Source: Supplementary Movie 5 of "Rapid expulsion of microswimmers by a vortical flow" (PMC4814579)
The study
The authors put a nickel microparticle in a hanging drop of motile Bacillus subtilis (strain 1085), spin it with a rotating magnetic field to create a vortex, and test how the flow affects the bacteria's positions and orientations.

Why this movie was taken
Other movies use dilute bacteria with a single particle, or dense bacteria with a longer chain of particles. This one uses a single particle, radius about 30 µm, rotated at 20 Hz in a suspension where bacteria swim collectively (in the paper, about 10^10 per cm3). The black disc is taken to be the particle. One panel, greyscale; no fluorescent marker is described. In the paper's figure of a dense suspension, whiter means fewer bacteria; the same reading is likely here but not stated. No clock or scale bar is visible in the frames supplied; frame interval, playback speed and the moments when rotation starts or stops are not stated. Many frames appear to be duplicates.

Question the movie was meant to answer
In a collectively swimming suspension, does rotating a single particle change how bacteria are distributed around it, and if so, where and how much?

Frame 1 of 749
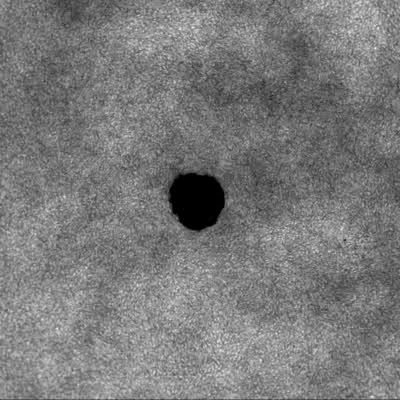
The system is a crowd of Bacillus subtilis, rod-shaped cells 5-8 µm long, each driven by a rotating bundle of flagella. Each cell pushes fluid out behind and ahead of itself. In other suspensions at this density, these flows and cell-to-cell contacts align neighbours into short-lived jets and swirls about 45 µm across, moving at 50-60 µm/s (PMC6203773). The nickel particle, the black disc, is an external stirrer: at 20 Hz its rim would move at nearly 4 mm/s, some seventy times that speed, with flow and shear falling steeply with distance. Shear turns elongated swimmers, so it could redirect where they travel and deplete or concentrate them near the particle, unless collective motion keeps remixing them.

At present the particle's ragged rim is sharp, so it is not yet spinning fast, and the cells fill the field up to its edge as a fine, unsmeared grain. Broad lighter and darker patches, many as wide as the particle or wider, probably reflect uneven cell density, though alignment or uneven illumination could contribute; the suspension is paler below the particle than on one flank. Close in, within about two radii of the centre, it is already some 10% darker than at three to four radii. This resting collar, from optics or from cells near the particle, is the baseline for any later one. No paler or crowded ring stands out farther away.

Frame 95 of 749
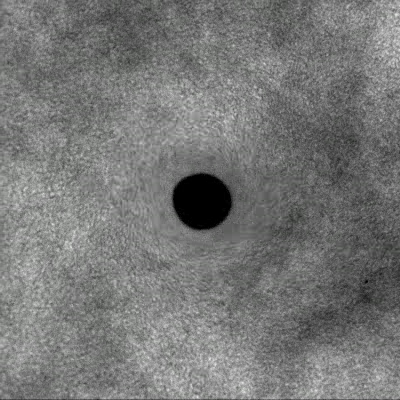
The particle starts spinning abruptly, between frames 23 and 25, and the nearby bacteria are swept into its vortex: the ragged rim blurs smooth and the surrounding grain gives way to concentric streaks reaching roughly one to two particle radii beyond the edge. Here the imposed flow probably far outpaces swimming, so cells are carried around and sheared whichever way their flagella push. The streaks may partly reflect rods turned along the flow, but motion blur alone would produce them. Blur hides individual cells without darkening their average, and the collar is no darker than before the spin, so no gathering of cells at the particle shows yet.

Farther out, the vortex moves the existing patches. A passive speck more than five radii away sat still until the spin began; it then drifts about 10 degrees clockwise and just as far outward, so slow flow reaches it. Close in the whole pattern turns faster, about 0.7 degrees per frame near three radii, falling to 0.2 near six, as expected for a vortex. The paler suspension once below the particle is thereby carried round its other flank to the top, while darker, presumably denser bands lie on the opposite side. No complete cleared or crowded ring has formed: flow appears at once, whereas any redistribution is slower.

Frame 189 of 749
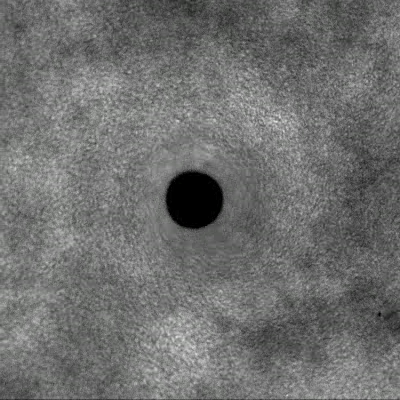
The vortex keeps carrying unevenly spread cells around, and the first contrast with the outer crowd appears. A paler, presumably less populated band curves around one flank of the particle, about three to four radii from its centre. It is not freshly emptied: pale suspension that lay above the particle has circulated clockwise onto this flank without becoming paler, while the darker, denser region once there has moved on beneath. Averaged around the circle, the zone at three to four radii keeps the grey it had before rotation, but beyond five and a half radii the suspension has darkened by almost a tenth in this interval. The band stands out because its surroundings become denser, if darker means more cells. Shear may be turning the swimming rods so that their own propulsion keeps them from filling it, but collective swirls could bring cells into the outer region too.

Inside the band, cells still blur into tangential streaks. The collar is about as dark as at rest, so it cannot be read as accumulation; its darkest side now lies below the particle. Farther out, a dense patch and the passive speck continue slowly clockwise, the speck also moving outward. Because the speck cannot swim, that outward part must come from flow, so active expulsion is not yet separable from transport.

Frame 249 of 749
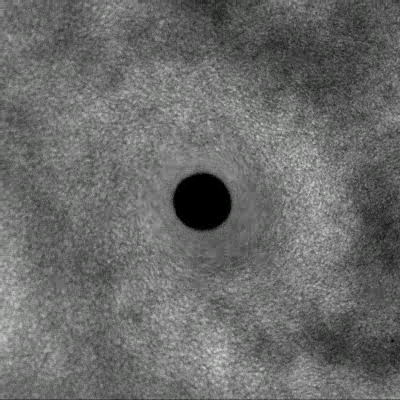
The vortex carries the thinly populated band farther round the particle, now to its side, where the contrast with the outer crowd sharpens. The band's palest part has turned about 40 degrees clockwise and lies four radii out, hardly paler than before. What changes more is the suspension outside: a denser crowd meets it at a sharper boundary, and the mean grey beyond five and a half radii falls by a further 7%. Cells swimming outward from the sheared zone could be packing there, because curved flow can turn the rods outward; but the zone itself does not lighten on average, so the extra cells may instead come from farther away or from another depth.

Transport plainly contributes: the band moves with the rotating pattern, and the passive speck again moves clockwise and outward. The opposite flank has become darker instead of clearing, which argues against a complete ring and suggests collective swirls or circulating dense patches are refilling it.

Next to the particle, the streaked collar remains somewhat darker than the band, especially below, but no more than it was before rotation. Cells may persist there, yet a resting optical shadow would suffice to explain it.

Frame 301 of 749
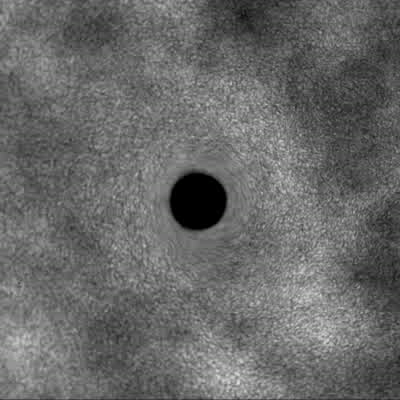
The vortex and the crowd's own swirls are now carrying the depleted region around and away, so it behaves less like a fixed zone being emptied. Its palest part slides clockwise along the particle's flank and outward, from about four to between five and six radii from the centre. A thinner pale band trails back closer in, and the dense patch formerly ahead of it has moved off or dispersed. This coherent displacement favours transport of thinly populated suspension; cells leaving by swimming could still contribute. At around four radii the average grey falls by some 7%, especially on the lower side, so denser suspension is flowing or swimming back in, and the zone loses ground.

Near the particle, the collar pales slightly until it almost matches the suspension at three radii, although its darkest part stays below the particle. If it reports cells, few extra ones are held there now. No encircling depletion has formed: the pattern remains patchy, with no closed ring.

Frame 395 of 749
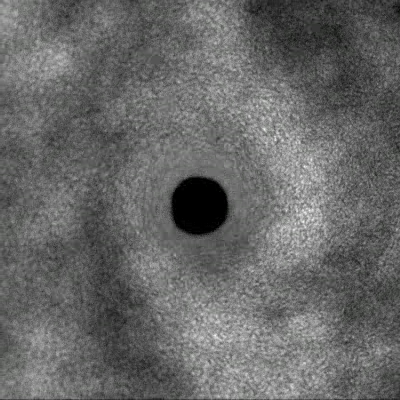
The vortex re-creates a thinly populated zone on the flank where the earlier patch was carried off. The suspension there brightens by nearly a fifth and stays three to four radii from the particle's centre. Finer structure meanwhile keeps drifting clockwise past it, far enough over this interval to have carried a simple patch well round the particle. Persistence amid circulating cells suggests depletion is being renewed on this side. Probably, shear keeps turning the rods so that they swim out faster than collective mixing returns them, though a stream of thin suspension entering from farther up could also feed it.

The opposite flank does the reverse. A dense band presses in to between three and four radii and darkens by about a quarter, leaving only a narrow pale strip inside it that runs on beneath the particle. The average around the circle therefore hardly changes: the crowd becomes more strongly divided, not evenly thinned. A dense tongue also pushes beneath the brightest sector, so the zone stays uneven and open.

Inside it, the collar is darker, especially below the particle. Its dark sector has crept only 10 to 20 degrees although the fluid there spins fast, so it may lie in slower layers at another depth, or be partly optical.

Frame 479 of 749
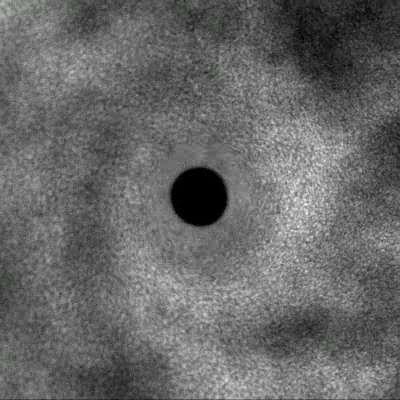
The depleted zone now survives an intrusion by the dense crowd, which strengthens the case that the vortex maintains it. The tongue of crowded bacteria that had pressed in beneath the brightest sector does not sweep round the particle. It condenses into a compact patch that recedes from about five to nearly six radii from the centre, while paler, presumably thinner suspension joins the side sector to the zone below. That sector stays between three and four radii out and the pale arc now runs under the particle and partway up the opposite flank. Outward-turned swimming, continually renewed by shear, could explain this; a passing collective jet could also have pushed the patch away.

Above the particle, pale suspension darkens again, so collective motion probably still returns cells there and the ring remains open. The streaked collar becomes more even: its dark side below fades until it is only slightly darker than the ring, and the part facing the bright flank is as pale as anywhere in it. The collar therefore gives little sign of retained cells at this stage.

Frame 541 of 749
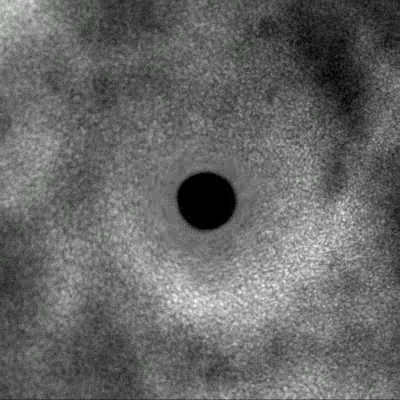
The vortex carries the thinnest part of the crowd around the particle while new thinning appears ahead of it. The palest, presumably most depleted sector moves clockwise from the side to beneath the particle, almost a quarter turn, yet stays just under four radii from the centre. Only about 40 degrees of this can be turning of the pattern as a whole. The rest comes from the suspension under the particle, which pales well beyond what arriving from upstream would bring, and joins into a continuous arc that rises up the opposite side. Clearing beneath fits shear-turned cells swimming out of this zone, although a jet of thin suspension entering from outside would look similar.

Behind the sector, the original flank greys, and a tongue of dense crowd stretches clockwise to about four and a half radii, probably drawn out by flow and collective motion. The compact dense patch smears and fades at about six radii. Above the particle the zone darkens further, so the ring is no nearer to closing there. The collar remains darker than the arc, now mainly above the particle and on the flank where the tongue presses in.

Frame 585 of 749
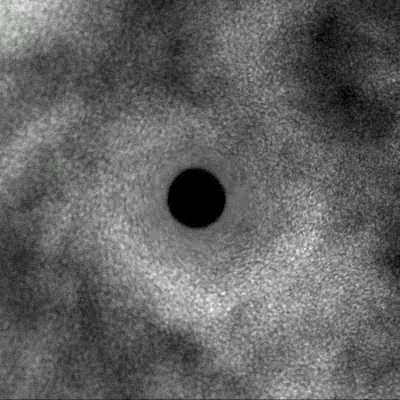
The vortex turns the pale arc slowly around the particle as cells circulate through it. Its very palest, presumably emptiest point is still beneath the particle, just under four radii from the centre, but the arc as a whole moves clockwise by 20 to 30 degrees, at the same rate as the streaks within it. One end fades on the flank it came from, and the other advances up the opposite flank. Transport along circular streamlines therefore explains most of this interval. The arc keeps its distance and its paleness while turning, so cells do not fill it in; shear-turned rods swimming outward would help to keep it thin.

The pale arc weakens toward the upper flank, and the suspension directly above the particle remains the least cleared part of the circle. The outer dense patch creeps clockwise at about six radii, while its inward tongue fades or withdraws. Outside the lower arc the crowd darkens against a sharper edge, consistent with expelled cells gathering there, although collective swirls could also bring in dense suspension. The collar's dark side has crept clockwise toward the bright arc's trailing flank, so it is not a fixed shadow.

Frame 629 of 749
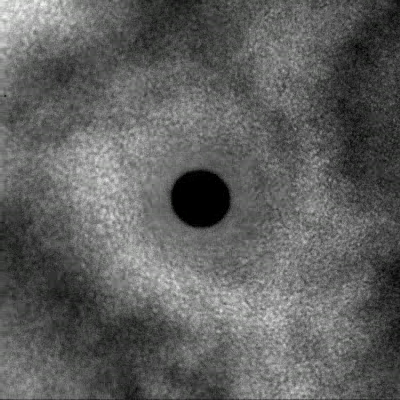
The vortex carries the depleted arc farther round, so thin suspension now borders most of the particle. The arc turns clockwise by about 40 degrees: its leading part climbs the flank, where it broadens about three and a half radii from the centre and bends toward the top, and its lower part stays pale because more of the arc moves in behind. Turning reproduces nearly all of the change at this radius. Newly added thinning is modest, below and on the trailing side, and the average grey of the ring stays the same.

Outside, the suspension darkens by another tenth beyond five and a half radii, the steepest fall so far, and dense crowds near six radii on both sides hem in the zone. The ring is becoming clearer mainly because it is spared this crowding. Shear-turned swimming that keeps cells out would do that; the fall is larger than the ring could supply, so cells probably also gather from farther off or from other depths.

The trailing flank loses some of its paleness, and a thin, dense streak curls clockwise through the weakest part of the ring, at the upper side, suggesting that flow and collective motion return cells there. The smooth collar darkens a little, mostly on the side near this streak.

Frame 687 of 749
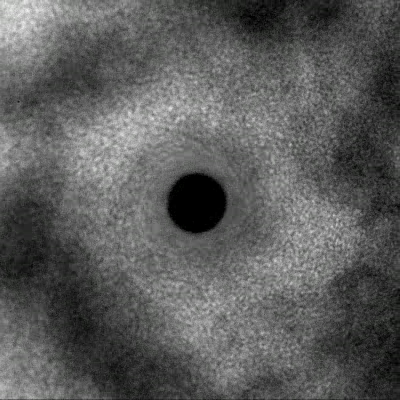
The vortex now comes closest to surrounding the particle with a depleted zone, although unevenly. The palest, presumably emptiest sector moves about an eighth of a turn clockwise, from the flank toward the top, staying between three and four radii from the centre. The dense streak that had cut through the upper weak part disappears, leaving that part paler. Meanwhile the opposite lower flank stays pale or clears out to about four and a half radii, although the suspension just upstream of it had been dense. One circulating patch cannot explain both sectors, so flow probably spreads thin suspension while shear-turned swimming renews it.

The sector below dims and thin suspension extends outward there, so collective motion still distorts the zone. Outside, dense crowds form a long band on one side and a patch creeping clockwise on the other, both possibly including expelled cells. A second passive speck, which has entered on the side opposite to where the first one left, drifts inward from nearly eight to about seven radii with hardly any circulation. The outward flow shown by the first speck was therefore not general. The collar darkens slightly again and remains ambiguous between retained cells and optics.

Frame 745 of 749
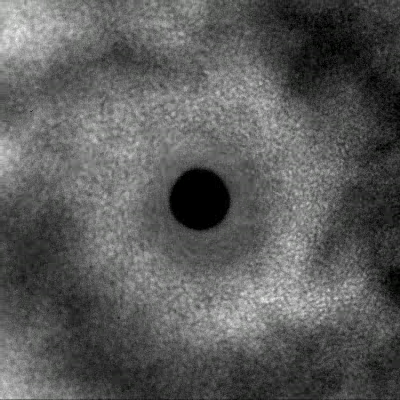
The depleted zone now surrounds the particle completely, though faintly in places, the closest the system comes to a vortex-centred pattern. The pale, presumably thinly populated sector at the top turns clockwise and fades, the flank ahead of it clears, and the sector on the lower flank slides clockwise toward the underside. The ring, three to four radii from the centre, around 100 µm, closes chiefly by evening out: its palest parts dim and its darkest parts lighten, while its average barely changes. Differential rotation probably smears the depletion around the particle, while shear-turned cells keep swimming out of it. It is weakest on the flank opposite the new clearing.

Collective motion still deforms the outer edge. One pale spur reaches nearly six radii and thins as a dense wedge of cells pushes between it and the ring. Outer dense patches also creep clockwise, one near six and a half radii. The passive speck drifts almost straight inward, giving no sign that steady outward flow clears the zone.

The collar reaches just over two radii on every side and darkens by about a tenth, the clearest change it has shown; it is now about a third darker than the ring, against an eighth before rotation. A shadow fixed at its resting strength would not deepen like this, so cells may be gathering around the particle, in or above the focal layer. Uncalibrated grey levels leave their number unmeasured.

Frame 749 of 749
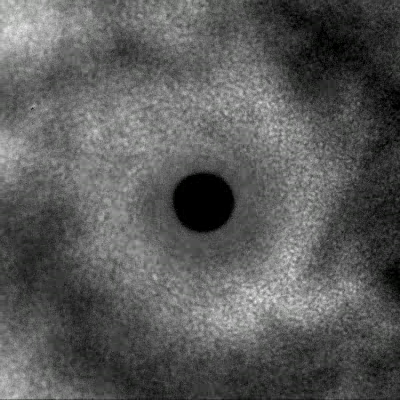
The suspension barely changes over these last few frames: the vortex is still running and the depleted zone persists as an uneven ring about three to four radii from the particle, palest on the lower flank and bordered by dense, irregular crowds. The inner grain remains smeared, so the cells there are still being swept round, and nothing here shows how the pattern would relax if rotation stopped.

The particle shifts sideways by roughly a seventh of its radius, no more than the wobble it has had since it began to spin. The inner collar, within about 1.7 radii, moves with it, whereas its outer margin follows only by about a third and the ring's outer edge by less than a fifth. The inner collar is therefore tied closely to the particle, by fast local flow or by optics, whereas the ring reflects slower redistribution by transport and probably shear-turned swimming, and cannot readjust at once.

Overall, the ring is on average little paler than the suspension was before rotation, while most of the crowd outside it has darkened by about two fifths. Rotation is thus accompanied by a partial, roughly annular zone that is spared this crowding and that collective motion keeps distorting. Its cause and the number of cells displaced cannot be settled from these grey levels.

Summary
*Bacillus subtilis* cells swim in a dense crowd whose collective jets and swirls normally keep remixing it, while the spinning particle imposes a vortex strongest at its rim. At frame 1 the cells reach the particle's edge, in irregular patches unrelated to it apart from a faint dark collar. The particle starts spinning at frames 23–25, and nearby cells are at once smeared into circular streaks. Until about frame 301 the vortex mostly carries existing thin and dense patches clockwise, while the outer suspension darkens. A paler flank is renewed by 395, and the pale arc runs beneath the particle by 479. It turns slowly round, borders most of the particle by 629, and evens out by 745–749 into a complete but uneven ring about three to four radii from the centre.

Probably, shear in the curved flow turns the rods so that their swimming carries them outward, while circulation spreads the depletion and collective motion refills it. Shear is known to set the swimming directions of bacteria in other flows (PMC7351478). Individual cells and their orientations are not resolved here, so this mechanism is inferred. No stop is seen.

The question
Partly. After rotation begins, a zone about 90–120 µm from the particle's centre becomes distinctly paler than its surroundings. Its own grey rises only about 7% over the movie, whereas most of the suspension beyond five and a half radii darkens by about 40%. If paler means fewer cells, rotation is accompanied by a relative depletion: the ring is spared while the crowd outside thickens. Comparing frame 1 with 629 and 749 shows this best; 395 and 479 show that it began one-sided.

A stable distance and renewed paling that turning cannot explain, at 395 and 541, support a particle-centred effect. However, one far patch becomes paler than the ring, and there is only one run, without a stationary-particle or non-motile control at this density. In companion movies, motile bacteria leave the surroundings of the spinning particle, while killed, dilute cells at 10 Hz stay evenly spread; this favours swimming, but those conditions differ. Without calibration or a clock, neither the number of displaced cells nor the rate can be given.

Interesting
First, the collar within about two radii was already an eighth darker than its surroundings before rotation, but ends about a third darker, mostly late, and its inner part follows the particle. A fixed shadow does not explain the deepening. Cells may be retained there: in a companion dilute movie, a few bacteria are trapped by the particle and released when it stops. Confidence is low to moderate. Fluorescent cells imaged with short exposures, a spinning particle without bacteria, and filming through a stop would test this.

Second, most of the field far from the particle darkens and its contrast doubles, yet one distant patch brightens strongly, so simple lamp dimming is unlikely. The ring barely lightens and cannot have supplied all these cells. They may gather from outside the field or from other depths, perhaps because oxygen use and swimming toward oxygen, known in this species (PMC5516866), concentrate cells independently of rotation. The change is fairly certain, its cause is not. An equally long recording without rotation, with oxygen controlled, would help.

Third, thin sectors and dense tongues circulate clockwise, faster near three radii than at six, and the ring closes largely as unevenness is smeared round the circle. Confidence is fairly high that transport dominates from interval to interval, and moderate that depletion is also renewed. Varying rotation rate and cell density, adding passive tracers, using non-motile cells and timing recovery after stopping would separate these processes.

